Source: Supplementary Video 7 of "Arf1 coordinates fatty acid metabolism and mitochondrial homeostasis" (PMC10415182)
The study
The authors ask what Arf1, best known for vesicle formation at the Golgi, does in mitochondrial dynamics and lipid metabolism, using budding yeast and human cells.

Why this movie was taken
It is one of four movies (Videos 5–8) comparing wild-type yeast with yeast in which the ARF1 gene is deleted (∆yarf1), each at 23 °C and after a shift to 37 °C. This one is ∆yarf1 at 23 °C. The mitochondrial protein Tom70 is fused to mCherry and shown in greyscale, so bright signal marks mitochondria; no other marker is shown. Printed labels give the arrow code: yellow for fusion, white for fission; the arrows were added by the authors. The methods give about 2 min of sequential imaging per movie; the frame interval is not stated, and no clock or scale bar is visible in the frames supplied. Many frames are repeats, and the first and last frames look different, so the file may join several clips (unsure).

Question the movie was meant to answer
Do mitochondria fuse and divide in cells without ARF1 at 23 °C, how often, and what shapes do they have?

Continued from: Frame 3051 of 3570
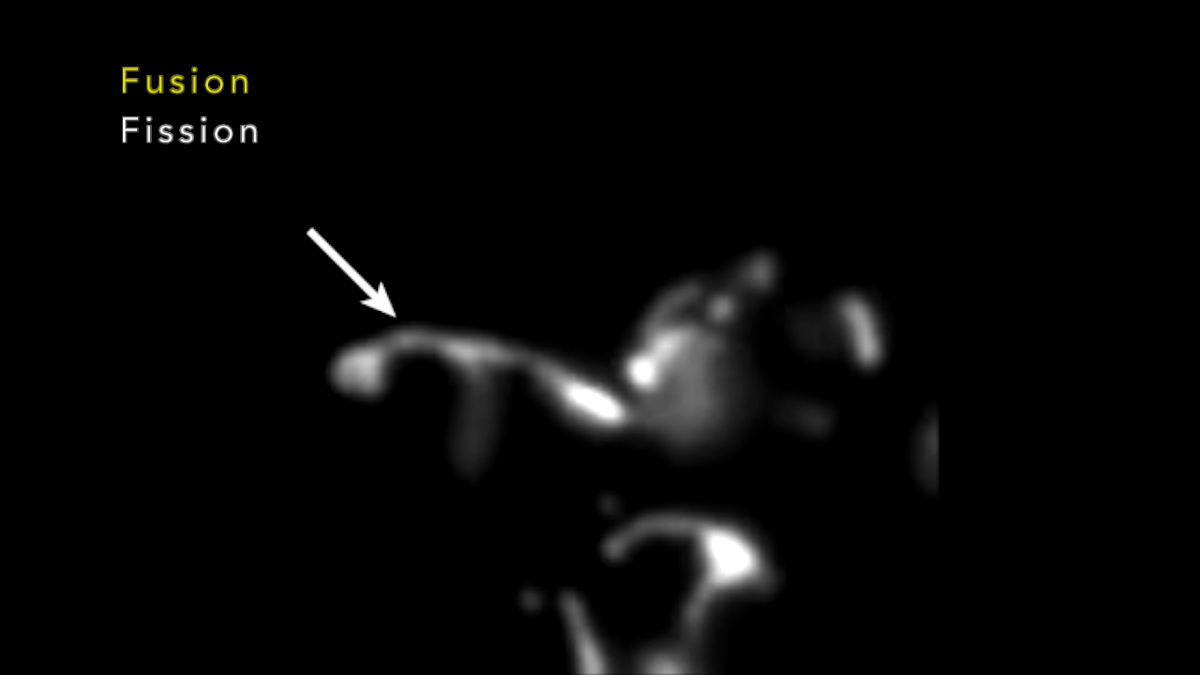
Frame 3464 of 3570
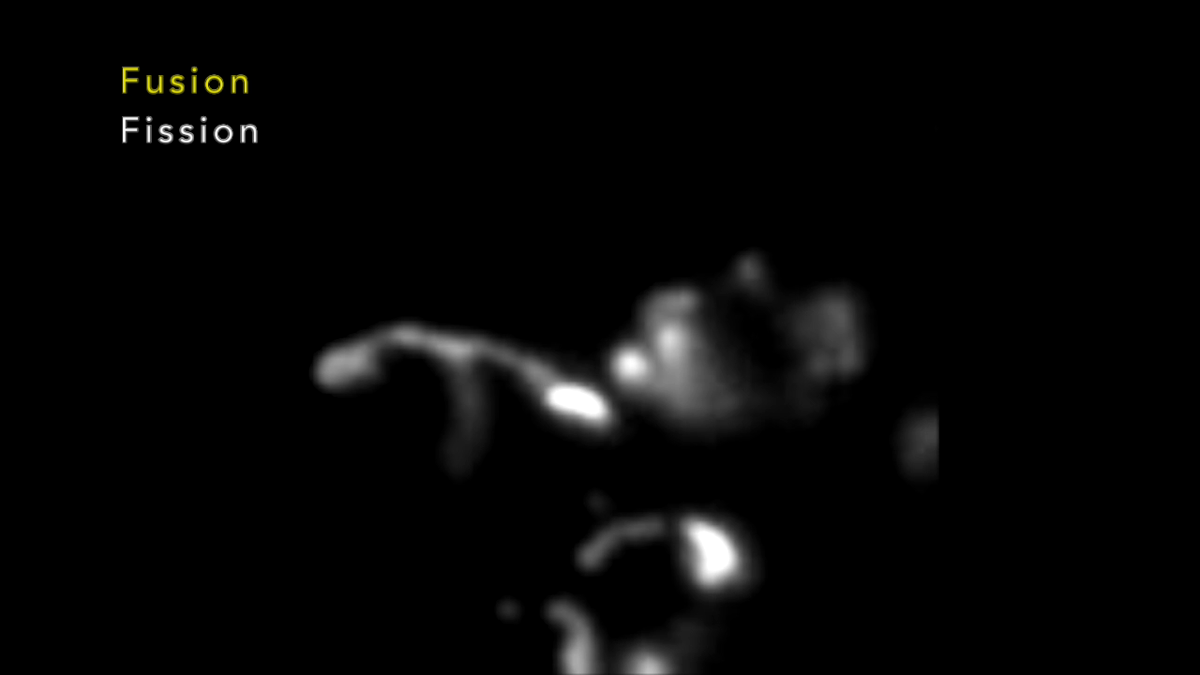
Without Arf1, the long mitochondrion's cut and repair follow a clear order, although this is a replay and adds nothing to the count. The knob sends out a second point while still attached; the neck then breaks, with the other point left facing the cut end. Reshaping of the knob therefore comes before the cut, so pulling on it may help thin the neck for Dnm1, though no force is visible. After a pause with the gap open, a thin, dim bridge appears at the fusion arrow, then thickens until the tubule looks even. That fits Fzo1-type joining followed by membrane spreading through the junction. Keeping the cut ends close, perhaps by cortical tethering, would make rejoining easy. The side branch stays attached throughout.

In the cell below, the compact mass loses its lower arm first, by fading, and its upper arm only late, through a sharp gap. The upper loss looks more like division, but is unmarked.

The neighbour's bright body stretches, curls into a loop and rounds into a bead, while its haze draws back from the long tubule's swelling. The early contact was therefore probably overlap rather than a stable join.

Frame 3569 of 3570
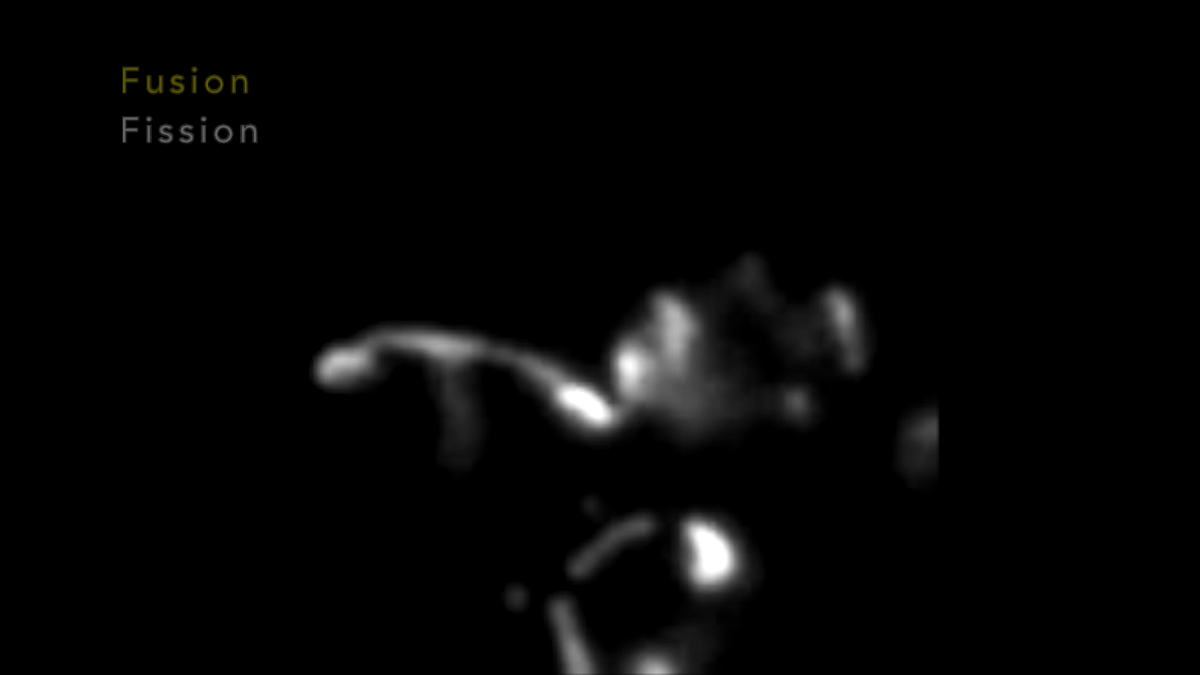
The long mitochondrion is making a late approach to its neighbour's, seen again because this is the end of the replay. The neighbour's bead stretches into a short rod pointing at the tubule's bright swelling. A faint tail first extends straight past the swelling, then hooks toward the rod's base. Because the haze had drawn back beforehand, this looks like a fresh approach, so the contact at the start counts less against it than I suggested. It could be a probing tip before Fzo1 tethering, but it is unmarked, and overlap between cells remains possible. The resealed knob stays attached, and the upper arm below remains apart from its mass.

Together, the three recordings show that yeast without Arf1 at 23 °C keep both fusion and fission, mostly in thin tubules, alongside persistent compact masses. The companion wild-type movie at 23 °C also shows bright compact bodies and a similar handful of marked events, so neither feature can be put down to Arf1 loss from these clips. True rates would need many unselected cells. The final dimming is an edited fade.

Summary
Budding-yeast mitochondria, outlined here by Tom70-mCherry, are known from other work to be shaped by Fzo1/Mgm1 fusion, Dnm1 fission and movement. Three recordings of cells lacking Arf1 each play twice, restarting near frames 783, 1917 and 3051. Each holds about 60 distinct images, so they lie about 2 s apart if a recording lasts the stated 2 min.

In the first (frames 265–1301), a cortical tubule gained marked connections along its flank and near the smaller neighbour, a hook-shaped mitochondrion gained one to the opposite flank, and the tubule apparently lost its far-end link. In the second (1399–2435), a slender tubule reached a small separate body, joined it for about 10 s, then parted at a fission arrow. In another cell, peripheral pieces fused into a rod that split about a minute later. One compact mass opened and elongated between frames 1819 and 1910. In the third (2533–3569), a long tubule separated from its knob and rejoined it about half a minute later. Thin tubules did most of the remodelling, while several compact masses persisted. The proteins responsible were not imaged.

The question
Yes, mitochondria both fuse and divide without ARF1 at 23 °C: five marked fusions and three marked fissions once replays are removed. Fusions are clearest in frames 265–685, 783–1196, 1917–2330 and 2533–2953; fissions in 1399–1819 and 2533–2953. Shapes include slender and branched tubules, rods, small bodies and bright compact masses (frames 265, 1910, 2533).

"How often" is answered only roughly: eight marked events in three fields of about 2 min each. The companion wild-type movie at 23 °C marks four fusions and three fissions in three recordings, so these clips show no obvious loss of either process. They are few and possibly selected, several changes are unmarked, focus drift can mimic breaks, and Tom70 cannot prove content mixing. Bright compact bodies also occur in that wild-type movie, so they are not unique to Arf1 loss.

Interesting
1. The long tubule rejoins its knob almost where it broke (frames 2533–2953, replayed to 3464), and the knob sends out a prong before the break. Tethers may hold cut ends close; in human cells, fission and fusion machineries share ER contact sites (PMC9725753), and yeast might do likewise. I am confident of the sequence, but not of complete scission, because weak signal remains in the gap. The wild-type movie also marks a fission and a fusion at nearly one site, so this need not depend on Arf1. Matrix photobleaching across the gap, with Dnm1, Fzo1 and ER labelled, would test it.

2. Compact masses coexist with dynamic tubules; one opens and briefly meets a small piece at the cell edge (frames 1819–1910, replayed to 2435). They could be packed tubules or swollen mitochondria. I am confident they recur, but not of their structure, and whether they are commoner without Arf1 is untested. Volumetric super-resolution or electron tomography in both strains, with ARF1 restored, would tell.

3. Some contacts are short. The slender tubule's join to the small body (frames 1399–1819) is undone within about five images, and a faint hook from the long tubule's swelling reaches the neighbouring mitochondrion late (2953–3044 and 3464–3569). These could be transient fusion or tethering without fusion; confidence is moderate for the first, low for the second, where overlap or separate cells would look alike. Fast three-dimensional imaging with a cell-outline marker and photoactivated matrix protein would decide.

